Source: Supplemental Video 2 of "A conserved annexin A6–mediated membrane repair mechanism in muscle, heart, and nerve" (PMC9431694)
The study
The authors put a GFP tag on the end of the mouse Anxa6 gene, so that the membrane-associated protein annexin A6 is made as annexin A6-GFP from its own locus rather than overexpressed. They wound the plasma membrane of isolated living cells of several types with a laser and film the tagged protein.

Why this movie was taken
It is the heart-cell part of the study. It shows an adult ventricular cardiomyocyte isolated from an Anxa6gfp mouse (homozygous in the matching figure), plated on laminin, in Tyrode buffer with 0.5 mM calcium. Green is annexin A6-GFP, the only channel. A multiphoton laser (920 nm, reduced power) wounds a small spot; the protocol targets the lateral membrane. Time-lapse of about 50 s in 7 frames; the general protocol is one image before damage, one upon damage, then one every 8 s, but exact frame times are not printed. The wound site is not marked and there is no scale bar in the frames.

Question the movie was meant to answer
Does the distribution of annexin A6-GFP in a cardiomyocyte change after a laser wound, and if so where and when?

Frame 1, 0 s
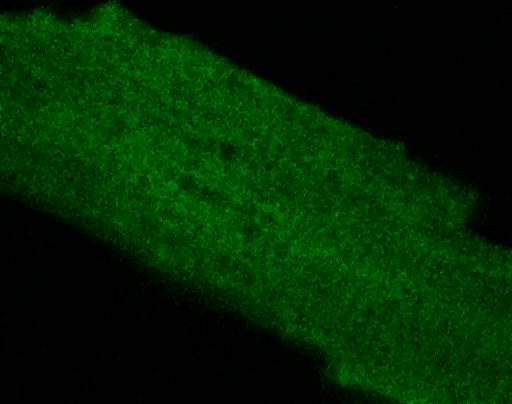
This adult ventricular cardiomyocyte is keeping most of its annexin A6 dispersed through the cytoplasm, and its membrane shows no sign of injury. That pattern could not be taken for granted: antibody work on heart tissue puts annexin A6 mainly at the sarcolemma and intercalated discs (PMC6831538), and overexpressed GFP-annexin A6 lines up on Z-discs in neonatal rat cardiomyocytes (PMC3037912), whereas in human myotubes it is cytoplasmic (PMC7409186). The sarcolemma separates 0.5 mM calcium outside from a cytosol that normally rests near 100 nM, rising to about a micromolar during each beat. Annexin A6 has two annexin cores that bind acidic phospholipids, such as the phosphatidylserine of the inner leaflet, when calcium is high enough. A tear would let calcium pour in, so the protein could act as a local sensor of injury; in skeletal muscle fibres, annexins gather at such wounds into a repair cap. The laser tests whether annexin A6 made at its native level does the same here.

Annexin A6-GFP fills the cell as a fine, grainy haze, with no continuous rim along the long, fairly straight lateral membrane and no bright focus on it. The steps in the outline are probably former intercalated-disc ends, where the cell joined its neighbours. A few small, dimmer patches deep in the cell probably mark organelles that exclude the protein; they are not evidence of injury. I see no sign of a wound response yet, so this frame serves as the baseline.

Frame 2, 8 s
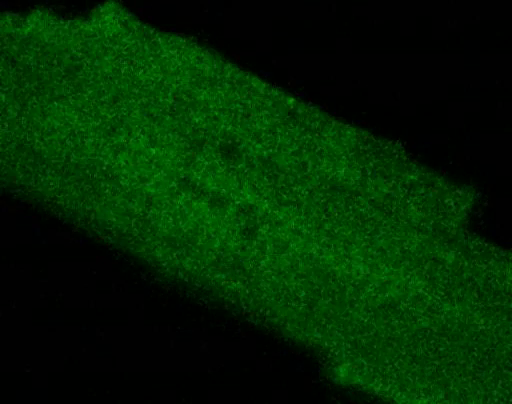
The cardiomyocyte has probably just been wounded and is starting to concentrate annexin A6 at the injury. A single small focus of annexin A6-GFP now sits on the lateral sarcolemma, midway along the straight edge, where the baseline showed only the even haze. The likely cause is calcium entering through a tear: near the pore it would reach far higher levels than in the bulk cytosol, enough for nearby annexin A6 to bind the exposed inner-leaflet lipid. Because calcium is quickly buffered and pumped away, binding would stay confined to the wound edge.

Just inside the focus is a small dim spot, which could be local depletion of annexin A6 as it moves to the membrane, or bleaching by the laser. The rest of the cytoplasm keeps its haze and the cell has not visibly shortened, so there is no sign of the hypercontracture that a large calcium flood can cause. One faint focus is still tentative; continued growth at this spot would confirm recruitment.

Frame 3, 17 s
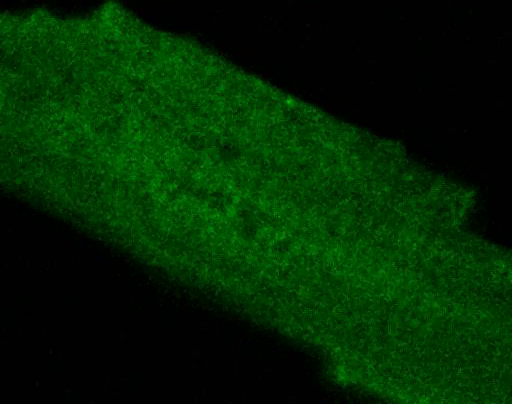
The cardiomyocyte is adding annexin A6 to the same point on its lateral sarcolemma, which strengthens the case for recruitment to a wound. The focus there is brighter and slightly larger than at 8 s but still compact, whereas chance cytoplasmic grain would not be expected to persist and grow in one place. Calcium probably still enters here, or entered long enough for newly arriving annexin A6 to bind lipid at the torn edge. The neighbouring sarcolemma has gained no visible rim, so the binding conditions appear to remain local.

Just inside the focus, the small dim spot has become a broader, softer dim area. A simple bleach of freely diffusing protein should refill within seconds, so its persistence hints at continuing local depletion or damaged cytoplasm, though GFP alone cannot separate these. The cell keeps its length and outline, suggesting that any calcium entry has not caused gross contracture. Whether the membrane has resealed cannot be judged without a dye-entry marker.

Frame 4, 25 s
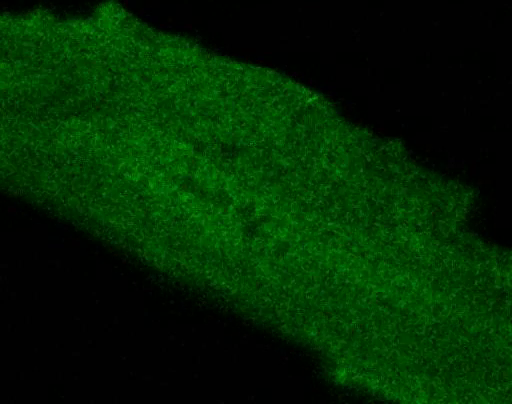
The cardiomyocyte has probably just twitched, carrying the annexin A6 focus with it. The lateral sarcolemma, nearly straight at 17 s, seems to bow outward beside the focus, but the displacement is not confined to the wound: at the same scan level the cytoplasmic grain is also out of place across the full visible width of the cell, far from the focus. The outline and grain scanned just before and just after are where they were, so the apparent bulge is mainly a whole-cell movement caught while one part of the image was being recorded. It fills about a fifth of the scan, so it lasted less than about 2 s. Calcium entering through a tear could have set it off, directly or by triggering release from the sarcoplasmic reticulum, but isolated cardiomyocytes also contract spontaneously and nothing here reports calcium. A membrane bleb is unlikely, because the bulge is filled with ordinary cytoplasm and distant grain moved too.

Annexin A6 stays concentrated on the displaced edge, which suggests that it is bound to membrane or damaged cortex. The focus is drawn into a short streak with a lower peak than at 17 s, as expected if it moved while being scanned, so this is not evidence of annexin A6 loss.

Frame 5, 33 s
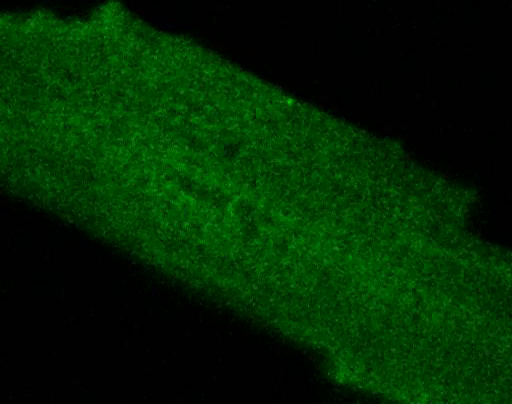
The cardiomyocyte has relaxed: its lateral sarcolemma is straight again, the grain across its width is back in register, and the annexin A6 focus has returned to the spot it held at 17 s. The whole-cell movement at 25 s was therefore a brief twitch and not a contracture. Relaxation needs cytosolic calcium to fall, mainly through SERCA uptake and sodium-calcium exchange. Any remaining leak is therefore probably small enough for the cell to handle, though this does not prove that the tear has sealed.

Annexin A6 is now a compact, rounded spot right at the cell edge, brighter at its peak than the streak at 25 s, which was probably smeared by motion. It holds about as much annexin A6 as at 17 s. Because the cluster survives a contraction and relaxation, it is probably anchored to wounded membrane or the cortex beneath, consistent with a small repair cap. The neighbouring sarcolemma still has no rim, so accumulation remains confined to one point. The dim area beneath it is no longer distinct, which may reflect refilling by diffusion or mixing during the twitch.

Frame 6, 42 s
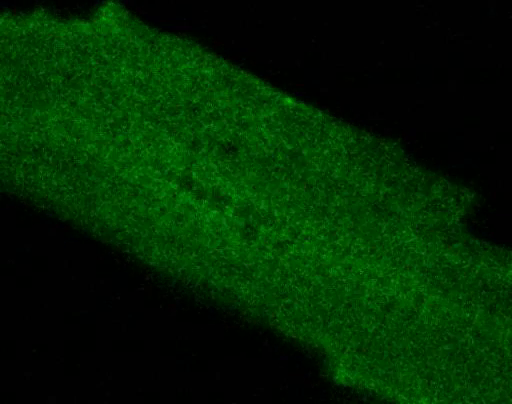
The cardiomyocyte is holding its annexin A6 cluster at the wound rather than building it much further, which suggests that recruitment is nearing a plateau. The focus keeps its place on the lateral sarcolemma at about the same brightness. It looks slightly broader along the edge, but this is within the frame-to-frame variation. Annexin binding normally reverses when calcium falls, so persistence means either that calcium is still high right at the lesion or that the bound protein is held in place. Annexin A6 could do the latter by bridging membranes with its two cores, but these frames cannot separate the two.

The sarcolemma stays straight with no second contraction, so the cell appears to be controlling its bulk calcium, in line with a brief twitch at 25 s. The deep organelle-like patches lying along the cell's long axis look more distinct, probably because the focal plane shifted slightly; the cytoplasmic haze otherwise remains, so only a small share of the annexin A6 pool has been recruited.

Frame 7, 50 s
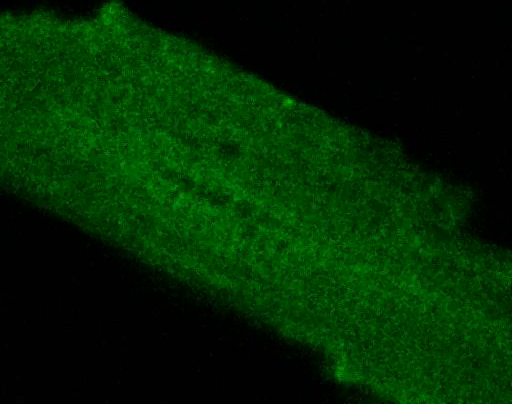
The cardiomyocyte is holding its annexin A6 cluster at the wound with no clear further gain, so recruitment has settled at a plateau by the end of the movie. The focus on the lateral sarcolemma contains about the same excess annexin A6-GFP as at 42 s. It is a slightly elongated spot lying just inside the cell edge, and the membrane does not bulge beyond its line. Net recruitment was therefore mostly complete by 17 s; later differences are within the frame-to-frame variation. In laser-wounded human myotubes, annexin A6-GFP likewise stays at the wound, still stable at about 90 s (PMC8877144). A steady amount could mean firmly held protein or a balance of binding and release, which these frames cannot separate. A small speck deeper in the cell below the focus is no brighter than grain elsewhere, so I do not count it as a second site.

The cell keeps its outline, and the focus holds less than 0.1% of the annexin A6-GFP signal in this optical plane, so nearly all of the visible pool remains unrecruited. Over the movie, native-level annexin A6 gathers at one point on the lateral sarcolemma from 8 s, survives a brief twitch and is still there at 50 s. That supports wound recruitment, but without a dye-entry marker it does not show that the membrane has resealed.

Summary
Annexin A6 is a calcium-dependent protein that binds acidic inner-leaflet lipid. A membrane tear can therefore recruit it where calcium enters, without engaging the whole cell. At 0 s the cardiomyocyte keeps annexin A6-GFP dispersed as a grainy cytoplasmic haze, with no focus on the lateral sarcolemma. By 8 s one small focus has appeared there, and by 17 s it is brighter but still compact, with a dim area just inside.

At 25 s one level of the image is displaced across the full visible width of the cell, and the focus is shifted and streaked. By 33 s everything is back in place, so the whole cell probably twitched for less than about 2 s while being scanned. The cluster then stays at about its 17 s level through 50 s, a plateau. It holds less than 0.1% of the annexin A6-GFP signal in the plane, and the cell keeps its outline, so it probably limits the calcium load. Calcium and resealing were not measured.

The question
Yes: annexin A6-GFP goes from dispersed to locally concentrated. The focus is absent at 0 s, first seen at 8 s, clearer at 17 s, displaced at 25 s, and back on the same point of the lateral sarcolemma from 33 to 50 s, with no clear growth after 17 s. The neighbouring membrane gains no continuous rim.

The movie answers where and when clearly, to within one frame interval, but answers only partly whether the wound caused the change. The laser site is unmarked, exact times are not printed, and this is one cell without an unwounded control. The timing and fixed position make recruitment to the wound the most likely reading. The frames do not show that annexin A6 repairs the membrane.

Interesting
1. The annexin A6 cluster survives a probable whole-cell twitch (25 to 33 s). It may be anchored to membrane or cortex firmly enough to withstand a beating heart cell's strain. I am confident that it persists and that the movement was not confined to the wound, less so about the anchoring or whether the wound triggered the twitch. Faster imaging with a calcium dye, paced and unwounded cells, and a myosin inhibitor would test this.

2. Recruitment is small and soon levels off: most of the gain comes by 17 s, although nearly all visible annexin A6 is still free to join. Supply is therefore unlikely to set the limit; a small wound or a short calcium influx could. I am fairly confident of the plateau, given one plane and seven frames, but not of its cause. Graded wounds with a dye-entry marker, and calcium chelation after wounding, would separate these.

3. A dim area lies just inside the focus at 8 and 17 s but is indistinct by 33 s. In the study's skeletal-muscle movie a much larger dark zone forms beneath the annexin A6 cap, so dimming there is not unique to this cell. It could be local depletion of annexin A6, bleaching or damaged cytoplasm. Confidence in the cause is low. Wounding cells that express free GFP, or a calcium-binding mutant of annexin A6-GFP, would help: dimming there too would argue against depletion by membrane binding.

